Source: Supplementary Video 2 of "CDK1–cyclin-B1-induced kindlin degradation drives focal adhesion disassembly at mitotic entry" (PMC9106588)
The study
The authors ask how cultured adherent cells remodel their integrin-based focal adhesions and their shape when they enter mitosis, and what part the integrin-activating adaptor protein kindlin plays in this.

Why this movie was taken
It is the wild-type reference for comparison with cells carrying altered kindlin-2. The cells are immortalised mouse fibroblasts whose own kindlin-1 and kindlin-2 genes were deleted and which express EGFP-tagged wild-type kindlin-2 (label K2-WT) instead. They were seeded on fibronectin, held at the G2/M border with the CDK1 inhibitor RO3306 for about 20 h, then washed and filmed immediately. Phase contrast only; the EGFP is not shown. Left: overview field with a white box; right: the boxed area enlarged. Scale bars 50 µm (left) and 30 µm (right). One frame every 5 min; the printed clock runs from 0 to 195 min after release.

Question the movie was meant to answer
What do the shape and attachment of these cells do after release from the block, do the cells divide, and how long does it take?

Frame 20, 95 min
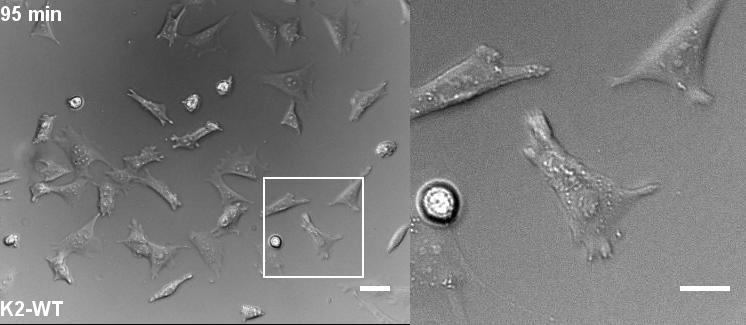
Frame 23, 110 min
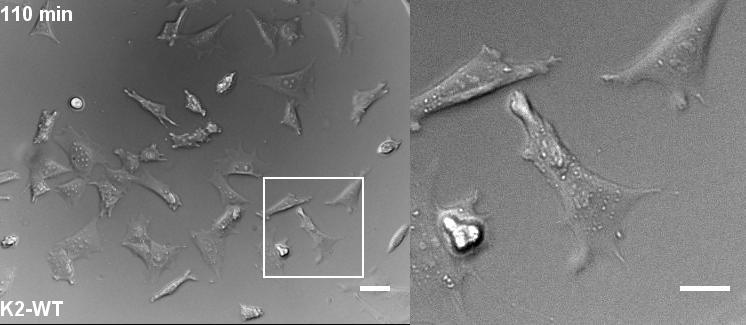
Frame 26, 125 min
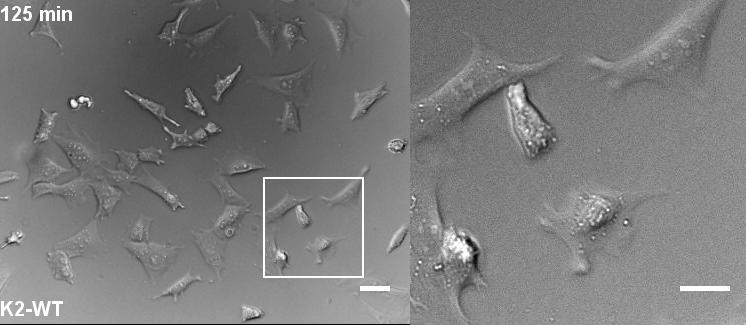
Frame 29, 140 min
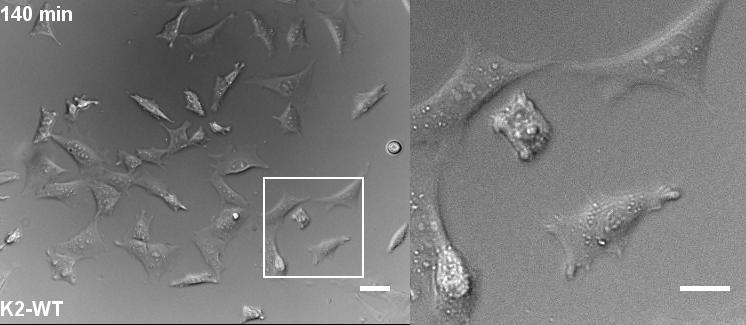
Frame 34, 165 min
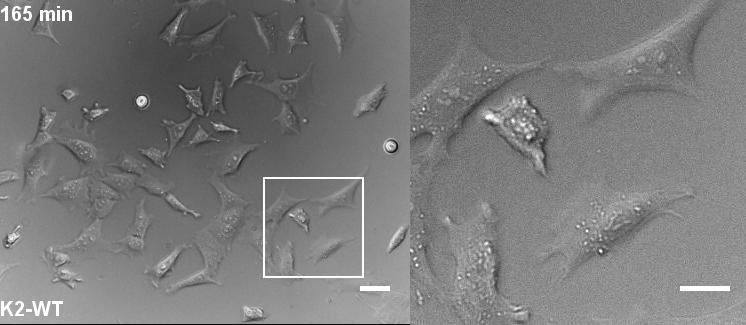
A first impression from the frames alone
Unequal sister spreading matches unequal inheritance of the anchored arms. When the boxed cell parts, the lower body keeps two of the three arms (right and downward) and the upper body keeps only the one toward the neighbour. The lower body then spreads well, while the upper contracts to a knobbly compact body by 135-140 min. The notes suggest unequal adhesion machinery or crowding. A simpler inference is that each daughter's spreading depends on how many re-formed anchor sites fall on its side of the cleavage plane.

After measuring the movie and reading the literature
Sister fibroblasts differ in spreading before they part
In the one clearly resolved dividing mouse fibroblast (1 of 5 pairs followed), the lower daughter already covered more ground than its sister before they parted, and the size of any further change at parting depends on how the faint cell edge is traced, so the movie cannot show that the number of inherited arms decides how well a daughter spreads.

The decisive test could not be run: this movie has one well-resolved sister pair, no adhesion signal, and four coarse pairs whose arms cannot be counted. What follows concerns that one pair unless stated.

A wild-type fibroblast rounds by 5 min and cleaves at about 30 min. Its daughters stay pressed together while they re-spread. From 70 to 120 min they look like one three-armed cell with a narrowing waist; between 120 and 125 min the bodies spring apart. The first reader proposed that the lower daughter then spread well because it kept two arms, and the upper contracted because it kept one.

The lower is larger, but this does not start at parting. Hand outlines give a lower/upper ratio of 2.0 at 105 min, 2.4 at 120 min, 2.1-2.4 through 175 min and 1.9 at the end. An automatic check gives smaller values before parting, 1.4 at 85 min and 1.8 at 120 min, and a rise to 2.4 at 145 min before falling to about 1.95. Stricter thresholds give a weaker gap before parting, nearly none at 120 min. They miss the thin lower cell, which thickens as it parts, so some of the rise may be detection. I therefore hold only that a gap existed beforehand; whether parting widened it is open.

The upper shortened from 53 to about 41 um and became knobbly without a clear area loss, and later re-elongated. Recoil is a natural reading, but force was not measured.

The arm count is loose. The upper has an extra spike; the lower's left arms come from fresh protrusion around parting. Arms also belong to the spread outline, so arms matching area in one pair is near tautology.

The upper's front process reached the neighbour at about 115 min and was gone by 135 min, which suggests contact-induced withdrawal as one cause of its compaction. In another pair (P7) a daughter with several processes balled up at 150 min and respread by 160 min. Three of four other pairs stayed at or below a ratio of 1.34, at coarse resolution. Three mutant movies gave no sisters to score.

The source paper does not discuss sister spreading in the passages found. Its Fig. 4f shows a similar-looking pair; Extended Data Fig. 4 has no sister areas. PMC7614879 measured sister area ratios in epithelial cells, where controls rarely reach 2 and loss of retraction fibres raises asymmetry.

Verdict: unequal sisters seen in one pair; the anchor-number rule is untested here and not supported.

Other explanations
(a) Anchor-arm number inherited at the division plane sets later spreading. For: 1 of 1 resolved pair has the larger sister with more arms; automatic ratios rise for about 20 min after parting; Fig. 4f shows a visually similar pair. Against: arms are part of the outline, so the match is close to built in; a gap is present before parting; new arms form on both sisters afterwards; in P7 a sister with about three processes balls up at 150 min and has respread at 160 min. 15%.

(b) Unequal volume at cleavage. For: lower body larger in outline at 30-35 min (636 v 512, 726 v 518 um2). Against: reversed at 40 min (513 v 592), so unresolved; the upper looks thicker. 10%.

(c) Contact inhibition or crowding alone. For: front process withdrawn at the neighbour. Against: a gap exists before contact; in P1 the flatter sister is on the crowded side. 10% as sole cause.

(d) Outline artefact. Direction lower > upper holds in 62 of 63 pre-parting automatic combinations and in all 18 post-parting ones, so a gap is real, but its size and trend are method-dependent. 5% that there is no real gap.

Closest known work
PMC7614879 (opened), nearest: measures larger/smaller daughter area ratio in MCF10A respreading. Control below 2 in 97.5% of divisions; 37% at or above 2 with HRasV12; replating without retraction fibres raises control asymmetry; asymmetry resolves in interphase. Daughters are described as respreading along retraction fibres into the mother's footprint. Same: unequal sister spreading tied to substrate attachment. Differs: epithelial cells; asymmetry linked to contractility, spindle tilt and fibre loss. Left as new: only the untested idea that arms per sister predict area, not found in the passages read.
PMC5823655 (opened): traction from migrating daughters ruptures the bridge in human fibroblasts. Differs: replated suspension cells, no sister-area comparison in passages read.
PMC5988567 (opened): adhesion disassembly at contacts in neural crest contact inhibition. Differs: not sisters, not mitosis.
PMC4949487 (search abstract only, not opened): mitotic focal adhesions and furrow shape in HeLa.

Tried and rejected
First automatic segmentation merged the upper sister with its neighbour. Re-done with a hand split line before parting and a region from the hand outline after: it includes some halo, is threshold-sensitive, and the two halves use different masks, so the step at parting is not a clean like-for-like test. My first draft said the ratio barely changed; the automatic series does not bear that out, and the claim is withdrawn. Unequal volume by watershed at 30-50 min: inconclusive. Four overview pairs: rough outlines, P1 and P4 touching neighbours or sister; no arm-area correlation attempted. Mutant movies: no scorable sisters. Search for classic work on mirror-image 3T3 sisters: nothing relevant returned.

